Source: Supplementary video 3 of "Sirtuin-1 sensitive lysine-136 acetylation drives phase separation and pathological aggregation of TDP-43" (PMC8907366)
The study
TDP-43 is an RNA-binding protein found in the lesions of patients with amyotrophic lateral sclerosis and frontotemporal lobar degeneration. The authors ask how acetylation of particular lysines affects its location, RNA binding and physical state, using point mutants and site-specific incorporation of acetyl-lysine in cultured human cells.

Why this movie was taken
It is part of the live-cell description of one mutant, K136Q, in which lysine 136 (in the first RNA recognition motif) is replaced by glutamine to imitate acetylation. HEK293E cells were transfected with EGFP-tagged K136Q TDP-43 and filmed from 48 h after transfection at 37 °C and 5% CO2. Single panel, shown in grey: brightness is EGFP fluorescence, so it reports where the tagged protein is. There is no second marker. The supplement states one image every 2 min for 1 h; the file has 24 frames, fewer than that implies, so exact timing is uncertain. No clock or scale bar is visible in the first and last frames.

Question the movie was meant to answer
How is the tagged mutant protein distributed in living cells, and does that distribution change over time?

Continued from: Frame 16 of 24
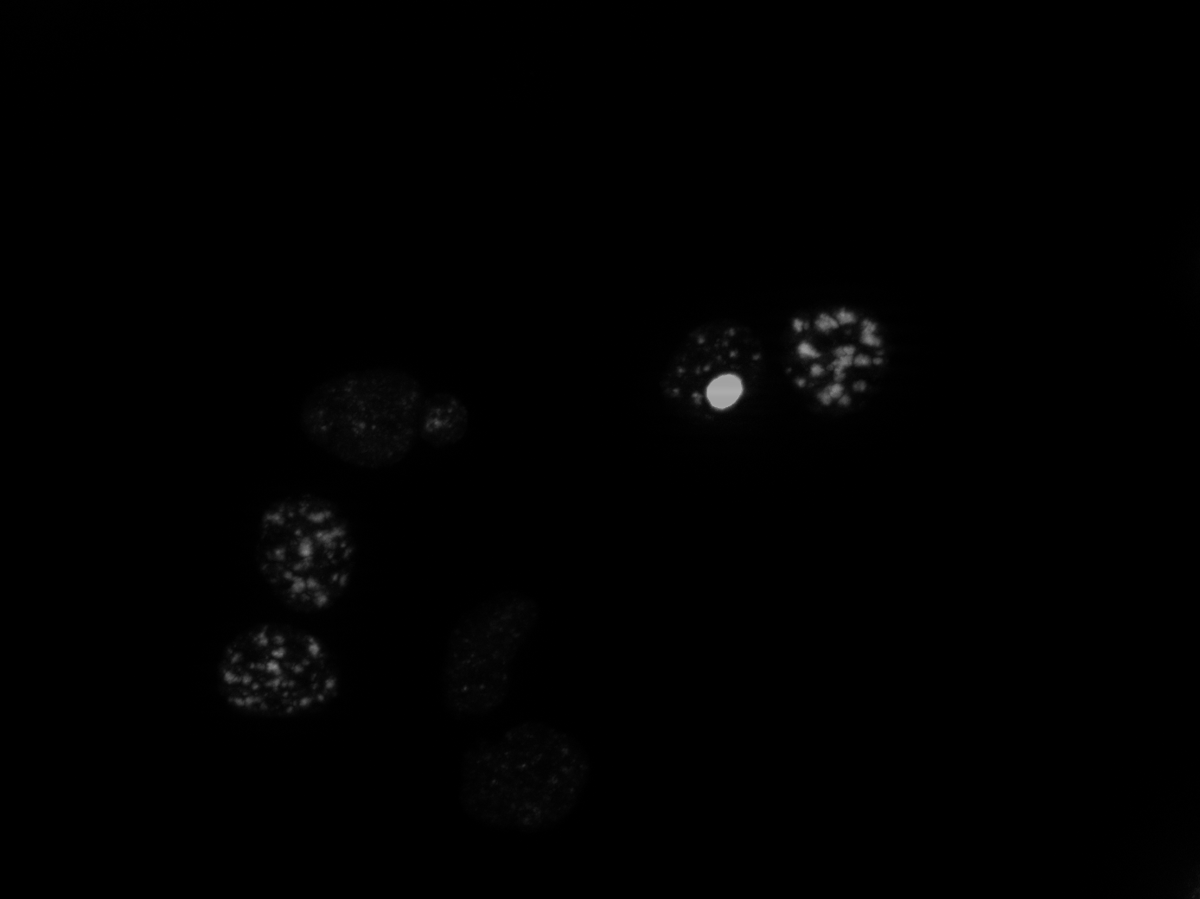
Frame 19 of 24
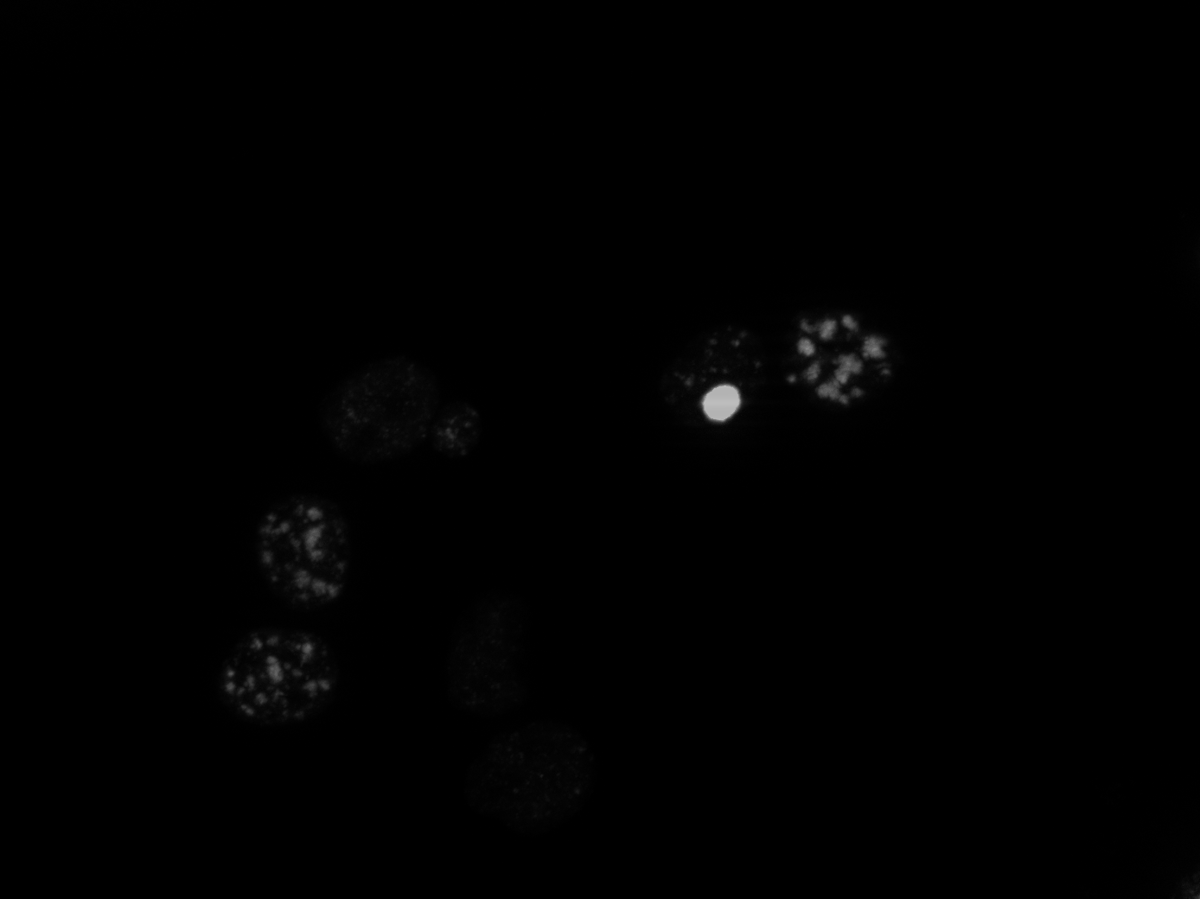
The mutant stays condensed, and two kinds of fading overlap. Every nucleus dims, by roughly 10 to 30% over these frames, as bleaching would cause. The signal around the giant body falls faster still, by about a third, so a shared fade does not account for all of it. The body's recorded brightness meanwhile rises by about a tenth, against the trend everywhere else. This fits protein draining from small foci into the body, but its saturated signal cannot be read as an amount, its size barely changes, and a shift in depth could brighten it while carrying foci out of focus. In the weakly expressing nuclei the specks are dimmer but still distinct, so they have not dissolved.

In the neighbouring nucleus and in both bright nuclei across the field, foci become fewer and coarser, the neighbour's central branched cluster becoming a blockier mass. Specks in the dim nuclei stay fine, so field-wide blur is an unlikely cause and gradual clustering becomes more plausible, although the clusters remain lobed.

The giant body moves to its nucleus's outer margin and loses the specks beyond it, so its enclosure within the nucleus is again less certain. No mutant visibly collects in the cytoplasm.

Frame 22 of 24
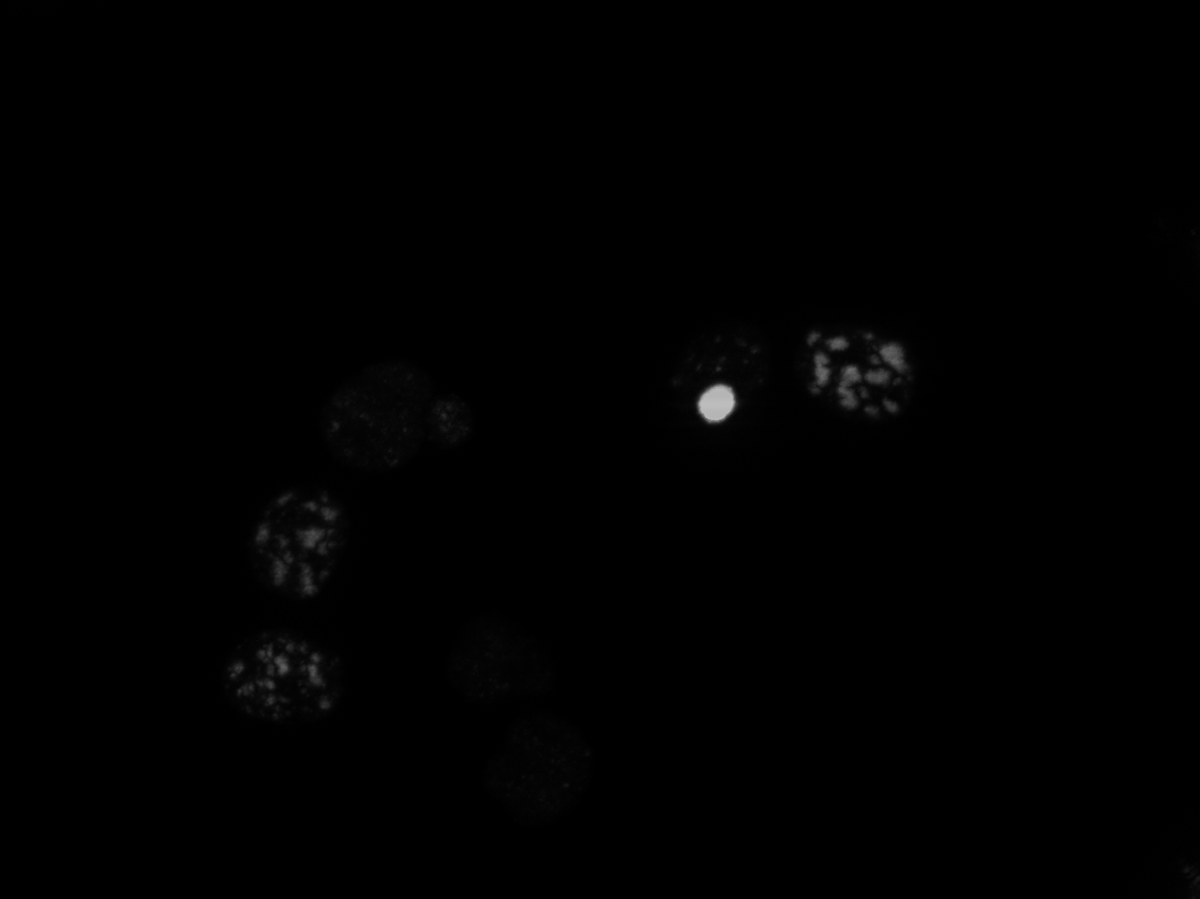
The mutant protein's clusters can separate as well as join. In the neighbouring nucleus, the central mass stretches into a bar, then parts into several pieces, while two foci along the side facing the giant body link into an elongated chain that persists. The cluster on the opposite flank becomes broader and smoother, so local fusion is possible there. The central separation shows that this mass was not a single coalesced drop; loosely touching foci, sorted by nuclear rotation, fit better. Coarsening pauses over these frames: the number of distinct foci no longer falls in any of the three bright nuclei.

Signal around the giant body drops by a further third, while the bright nuclei lose about a tenth and the dim ones between a sixth and a quarter. A few specks stand out in the large dim nucleus, but it keeps losing signal overall, so this is specks moving through focus on top of a steady decline, not recovery.

The giant body stays a compact oval of nearly unchanged size at its nucleus's outer margin, with no specks beyond it and no visible uptake of foci. The former bean-shaped nucleus broadens again, further evidence of reversible deformation, and no mutant visibly collects in the cytoplasm.

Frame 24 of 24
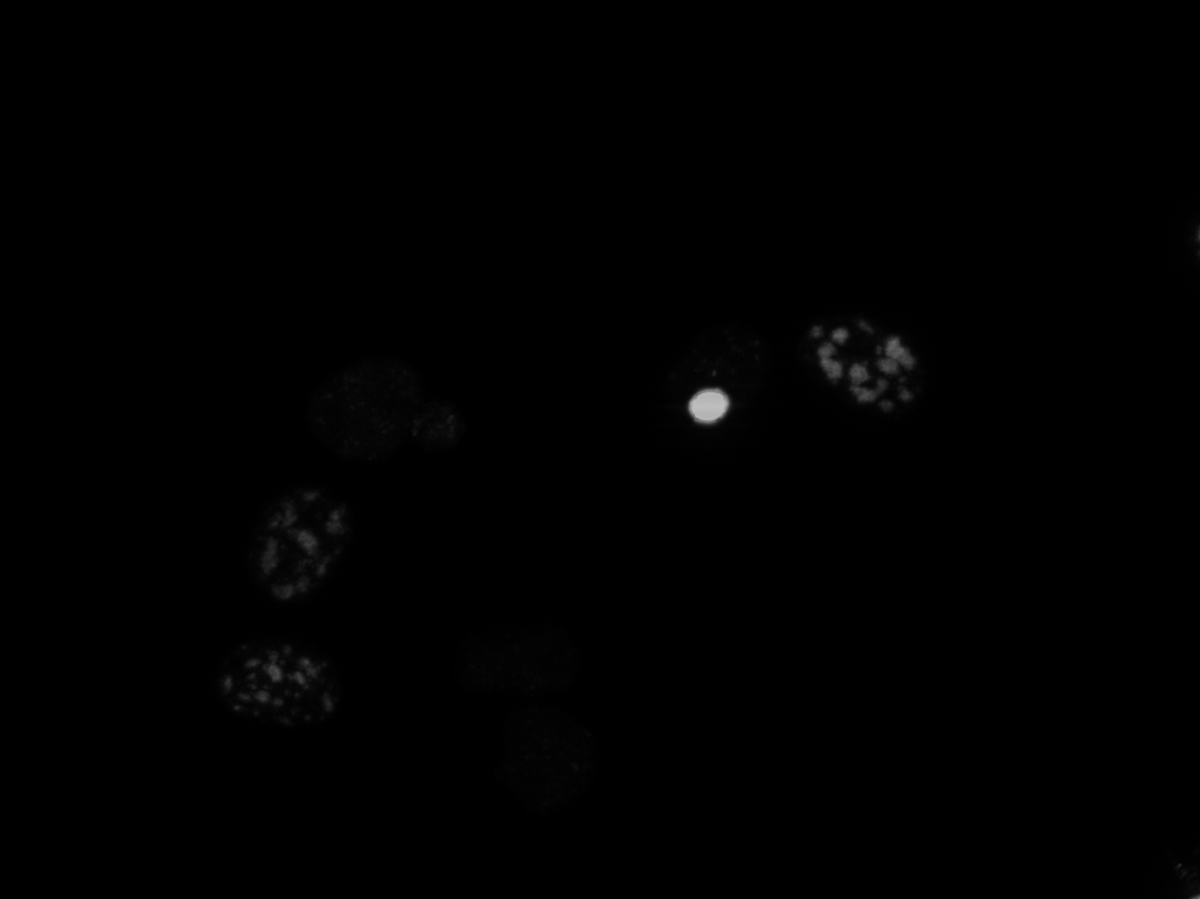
The mutant ends the movie condensed and nuclear, as it began, but more coarsely: the three bright nuclei now show less than half as many distinct foci as at the start (32 to 15 in the giant body's neighbour, 32 to 14 and 40 to 16 in the other two). No single fusion is convincing. In the neighbouring nucleus, which lengthens obliquely, the broad cluster on the flank away from the giant body breaks up into distinct lobes, so my suggestion of local fusion there now looks unlikely. The chain on the facing side persists, while the central pieces regroup around a dark space. Sticky or tethered foci that gather slowly, rearranged by nuclear rotation, would do this.

The giant body keeps the same oval form and size, but its long axis swings by about a quarter of a right angle or more to lie across its nucleus's outer margin. A body that turns without rounding up is either stiff or squeezed. Its companion specks fade to near nothing, but one small focus remains near its inner rim, unmerged. Over these last frames that loss is little faster than in the dim nuclei, so bleaching can explain most of it. The former bean-shaped nucleus lengthens again, and no mutant visibly builds up in the cytoplasm. Whether these assemblies exchange molecules would need photobleaching recovery.

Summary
TDP-43 is normally kept dispersed in the nucleus largely by RNA binding. K136Q lowers affinity for target RNA and forms nuclear foci in other work (PMC10567115). In this movie EGFP-TDP-43 K136Q is already condensed at frame 1, 48 h after transfection: fine specks in weakly expressing cells, larger foci in brighter ones, and one giant body in or against a nucleus. By frame 4 (about 6 min at the stated interval) the body loses its neck. It is nearly round at first, then from frame 10 (18 min) stays oval, about 1.2 times as long as wide, without lasting growth.

Nuclei turn and deform throughout, carrying their foci along. In the three brightest nuclei the foci coarsen gradually, to less than half as many distinct ones by frame 24. Clusters stay lobed and can separate (frames 22 to 24), so individual fusions are not established. Every nucleus dims from the first frames on, as bleaching would cause; from about frame 8 (14 min) the foci around the giant body fade faster than the rest. By frame 24 (about 46 min, or up to 1 h given the uncertain timing) the mutant is still condensed, with no visible build-up in the cytoplasm.

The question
The movie answers this partly. Distribution is clear: frames 1, 5, 10, 19 and 24 show the mutant in discrete foci within oval territories that are almost certainly nuclei, though unmarked, with little signal outside. In a companion movie of the same mutant, faint cell outlines show the foci confined to one region of each cell. The giant body's side of the nuclear envelope remains unresolved, since frames 10 and 24 suggest different positions.

It does change over time, within a persistent nuclear pattern: foci in bright nuclei become fewer and coarser (compare frames 1 and 19). Uniform blur is an unlikely cause, because specks in dim nuclei stay fine, but rotation and focal shifts prevent a firm claim about any one fusion. The same mutant coarsens more plainly in another companion movie, where a bright nucleus goes from fine grain to large foci while dimmer ones stay fine. None of the paper's movies shows wild-type protein, so the pattern cannot be attributed to K136Q from them alone, and liquidity is not measured.

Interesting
First, the nucleus with the giant body keeps only about 6% of its initial mean signal outside the body, against 16 to 42% in the other large nuclei, although it began among the brightest. A uniform fade cannot explain that. The body's recorded brightness also rises from frame 15 to 20 while all else dims. The body might draw protein from small foci; spread through its volume, that gain would barely widen it. In other work, large inclusions deplete free nuclear TDP-43 (PMC10023653). Confidence is low to moderate, because the body's signal is saturated and tilting could contribute. Unsaturated, bleach-corrected 3D imaging would test it.

Second, clusters stay lobed for many frames and can part, and the giant body stays oval while it turns. They may be viscous, gel-like, squeezed or tethered to chromatin or RNA. Confidence in the shapes is moderate, in the cause low. Photobleaching recovery and tracking against a chromatin marker would help.

Third, giant bodies coexist with small foci in at least two cells, so they may be a distinct material state. In other work, TDP-43 deficient in RNA binding forms nuclear shells around HSP70-rich cores (PMC10023653). Confidence is low; unsaturated imaging with HSP70, lamin and phospho-TDP-43 staining would test this.

